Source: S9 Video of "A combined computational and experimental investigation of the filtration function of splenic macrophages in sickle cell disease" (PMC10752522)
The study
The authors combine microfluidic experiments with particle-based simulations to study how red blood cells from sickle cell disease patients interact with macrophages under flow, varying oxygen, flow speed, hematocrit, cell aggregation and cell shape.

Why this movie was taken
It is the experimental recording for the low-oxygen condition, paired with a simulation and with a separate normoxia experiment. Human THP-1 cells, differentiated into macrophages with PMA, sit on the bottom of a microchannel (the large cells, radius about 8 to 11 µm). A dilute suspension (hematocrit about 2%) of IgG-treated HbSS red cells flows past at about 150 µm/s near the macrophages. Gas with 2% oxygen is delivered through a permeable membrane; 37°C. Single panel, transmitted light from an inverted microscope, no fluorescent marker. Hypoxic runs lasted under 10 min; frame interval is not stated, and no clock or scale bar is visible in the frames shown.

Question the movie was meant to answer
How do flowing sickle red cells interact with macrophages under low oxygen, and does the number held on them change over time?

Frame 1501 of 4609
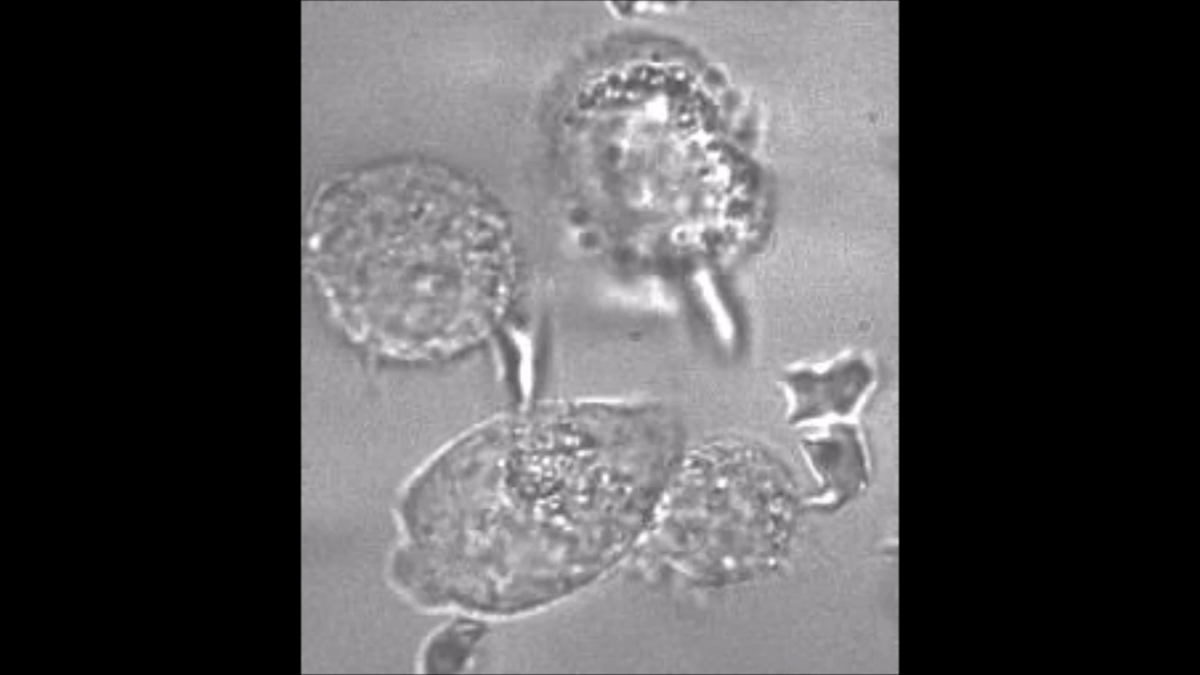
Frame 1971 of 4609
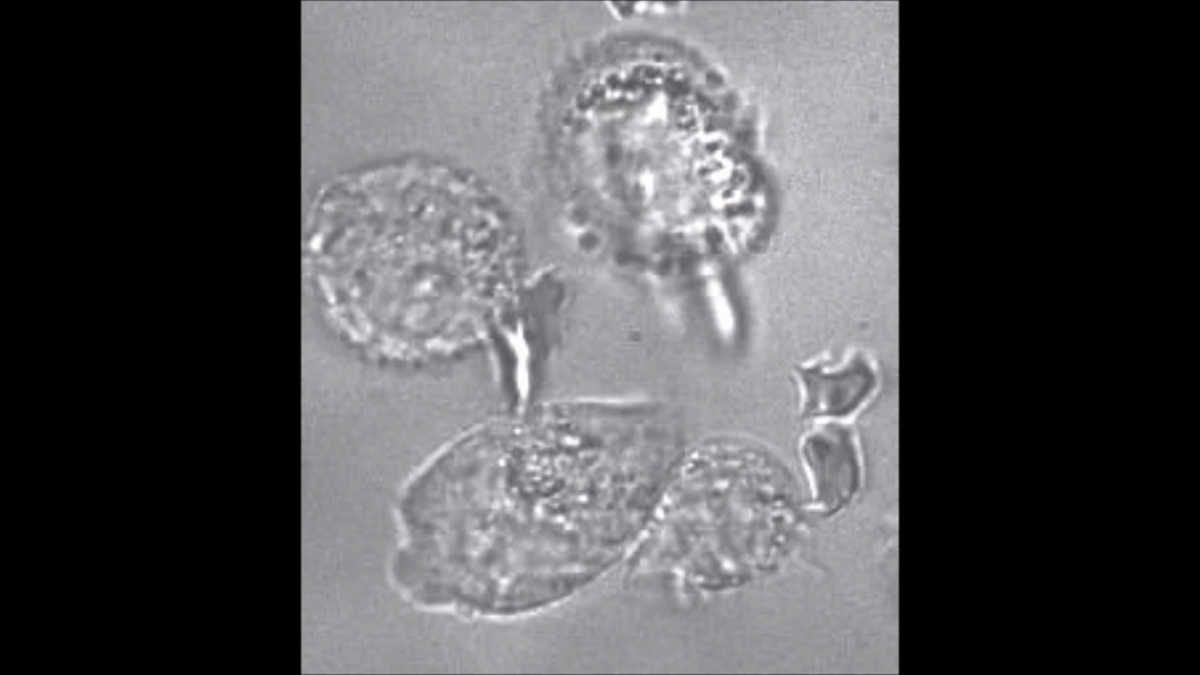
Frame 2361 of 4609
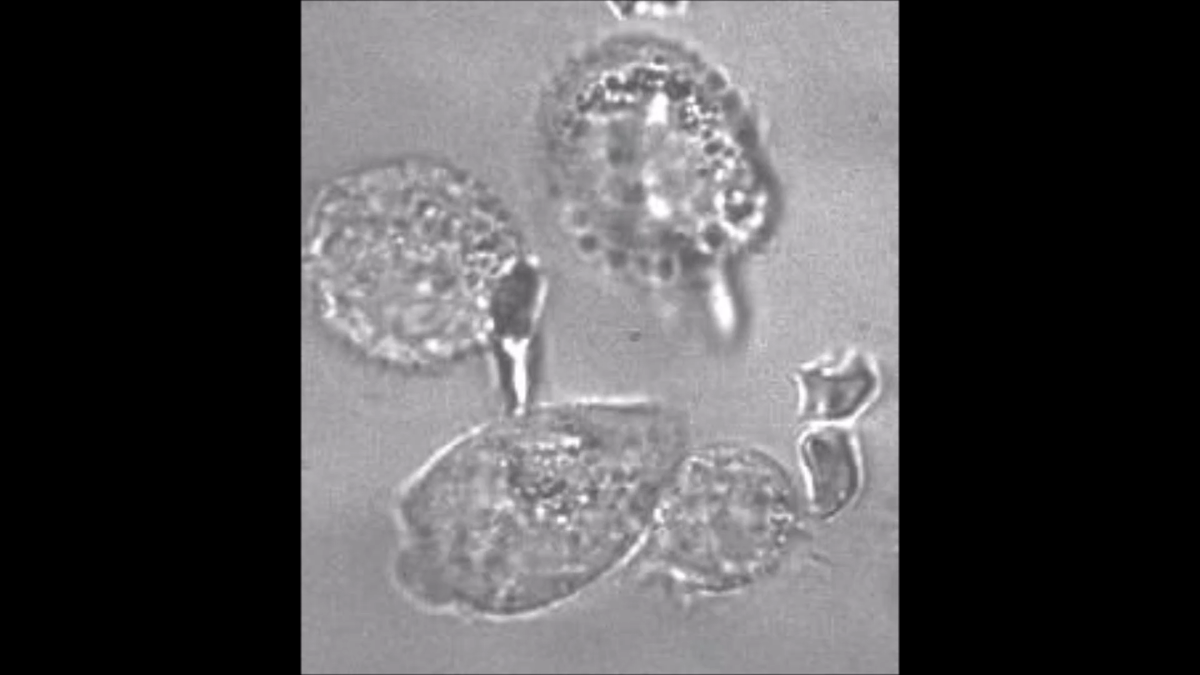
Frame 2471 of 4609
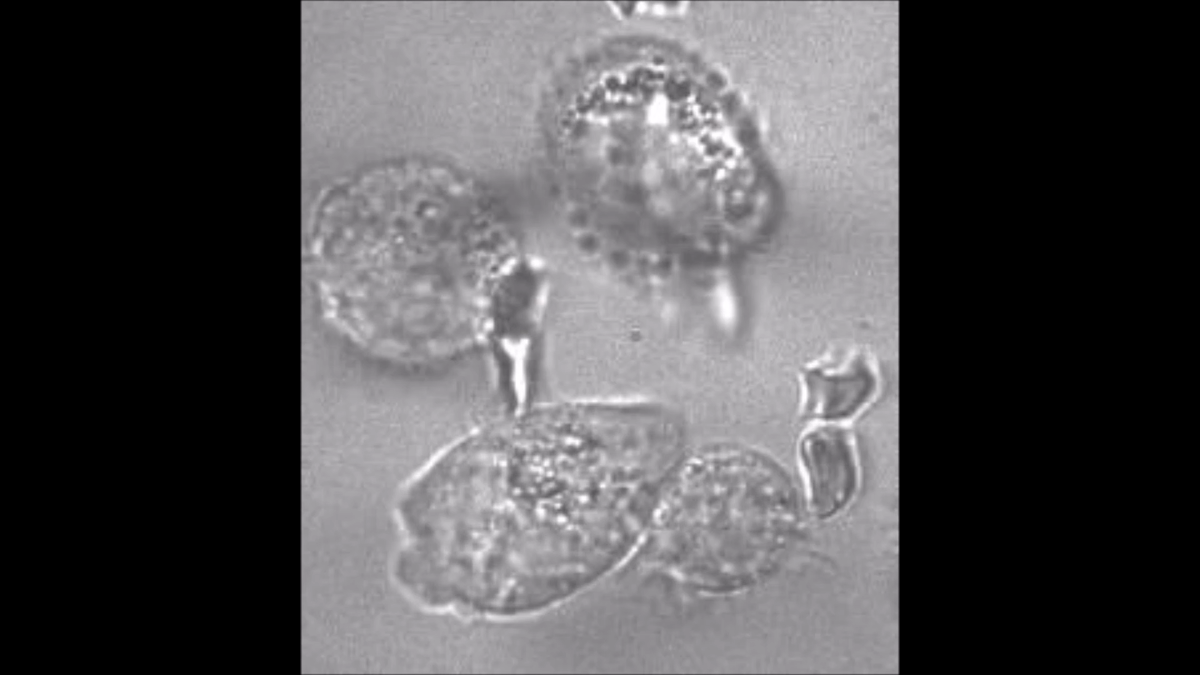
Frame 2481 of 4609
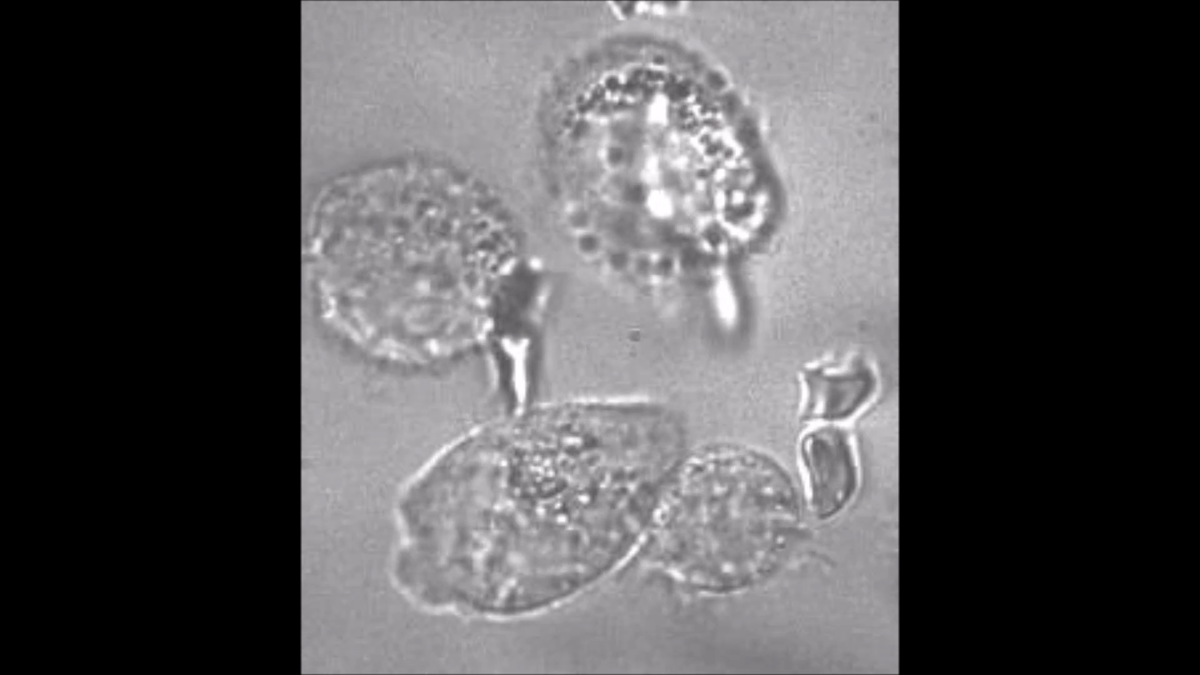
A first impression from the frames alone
A bright oval body emerges inside the macrophage, grows and persists. Seen: frames 1-981 show no single compact body here, only a broad bright-rimmed clear region. Small bright spots appear from about 1183-1501, a larger spot by 2235-2361, and a large smooth oval by about 2481-2831 that keeps its place to 4601. It is as bright as the external rod and becomes one of the most prominent structures in the cell. The notes only call it 'central bright spots'. Inference: it may be a growing vacuole or macropinosome, a lipid body, or internalised red-cell material. It arises after the first captures, but timing alone does not link them. As the cell body thickens, lensing could also make such a spot.

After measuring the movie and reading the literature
Bright oval beside a macrophage's retreating inner edge
In one macrophage a bright oval patch appears and grows beside the retreating edge of the cell's thick part; light bent by that edge is the likeliest cause, but the movie cannot rule out a real compartment or swallowed red-cell material.

What cannot be settled comes first. Whether the bright oval is a compartment or an optical effect needs a z-scan or dyes, and this movie has neither. The claim concerns one oval, in one of four macrophages, in one movie.

The oval is seen. In the upper macrophage it is detected at 70 pixels near frame 2001, reaches 680 by frame 2801, and lasts to the end. No frames are duplicated, and it grows while neighbouring texture is stable. Refocusing near frames 3417-3569 narrows it but does not remove it.

The first description needs correcting. The spot at about 1201-1500 becomes a separate streak above the oval. The oval moves about 46 pixels instead of keeping its place. Its match in brightness to the rod is clipping. Bright material was also present from the start: bright area over the thick body was larger at frames 1-400 (5860 pixels) than at 4000-4600 (3800), although it rose partway through.

The cell changes shape at the same time. Its thick body draws towards the upper right and leaves a flat granular lamella. The dark edge of that body retreats in three of three strips beside the oval's centre line, and the dark band closes in on the oval. Source Fig 3A shows a larger saturated mass with a dark border at t1, and the oval as part of the rim at t2. I infer, at about 55%, that the oval is light refracted by this steepening edge.

Some measurements speak against that. The strong border correlation I first obtained (0.91) came from a tracker jumping between bands; a continuous tracker gave -0.58 raw and 0.29 to 0.55 after detrending, probably because it followed a stationary band. Sideways co-movement with the upper-left border holds only on slow time scales (0.66, falling to -0.08). One neighbour profiled has a similar but much weaker rim, and none of three neighbours shows a matching oval. The oval's smoothness and survival through refocusing also fit a real inclusion.

A vacuole (18%) or internalised red-cell material (12%) therefore remains possible. Engulfment is reported in this system (PMC9963977), but no red cell is seen entering here. None of five other movies shows a comparable oval in the sampled frames, though none has a macrophage of this shape. The paper shows the patch without comment and counts adhered cells only. Interest is low.

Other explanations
1. Vacuole or macropinosome, about 18%. For: smooth outline, roughly tenfold growth, persistence through refocusing. Against: it moves with a retreating cell border, and an upper streak and top wedge are similar bright bodies. A watery body might contrast oppositely to the haemoglobin-rich rod, but sign depends on height. Untested: fluid dye.

2. Internalised red cell or fragment, about 12%. For: size and brightness; PMC9963977 reports engulfment starting after about a minute in this kind of device. Against: it grows in place and no red cell is seen entering there; in refocusing the rod lengthens (37 to 47 px) while the oval narrows. A bright segment in line with the rod appears inside the lower-right outline at 3449-3545, separate from the oval. Untested: red-cell label.

3. Lipid body or dense organelle, about 5%. No direct support. Untested: lipid dye.

4. Focus drift alone, about 5%. Growth at 2001-2801 occurs with stable neighbour texture and floor speck.

5. Something else, about 5%.

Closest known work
PMC9963977 (opened, passages read) is the nearest: THP-1 macrophages and sickle cells under hypoxia in a microfluidic device. Engulfment begins after about a minute, sickled cells are taken up faster, and phagosomes are shown inside macrophages. Same: system and possible internal bodies. Differs: there uptake is followed or labelled; here nothing is seen entering at the oval. What is left as new is one unexplained bright patch in one cell.
PMC10752522 (opened): source paper; shows the patch in Fig 3A without comment.
PMC9317764 (abstract only): a drop's dark annulus in brightfield is caused by refraction at its meniscus; same optical principle, not a cell.
PMC9630563 and PMC9203271 (abstracts only): macropinosomes form large vacuoles and shrink in immune cells.

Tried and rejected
The rho of 0.91 with a distant border is withdrawn: the tracker switched bands. The local-edge gap is circular. Granule trackers hopped between granules, so the statement that granules stay still rests on one tracked dot (SD 1.8 px) and the kymographs. Low-threshold components merged neighbouring spots. Plots in a check used wrong columns, except the correlation panel. Brightness comparison with the rod was dropped because both clip. Neighbour blob sizes include attached red cells and were not used as support.

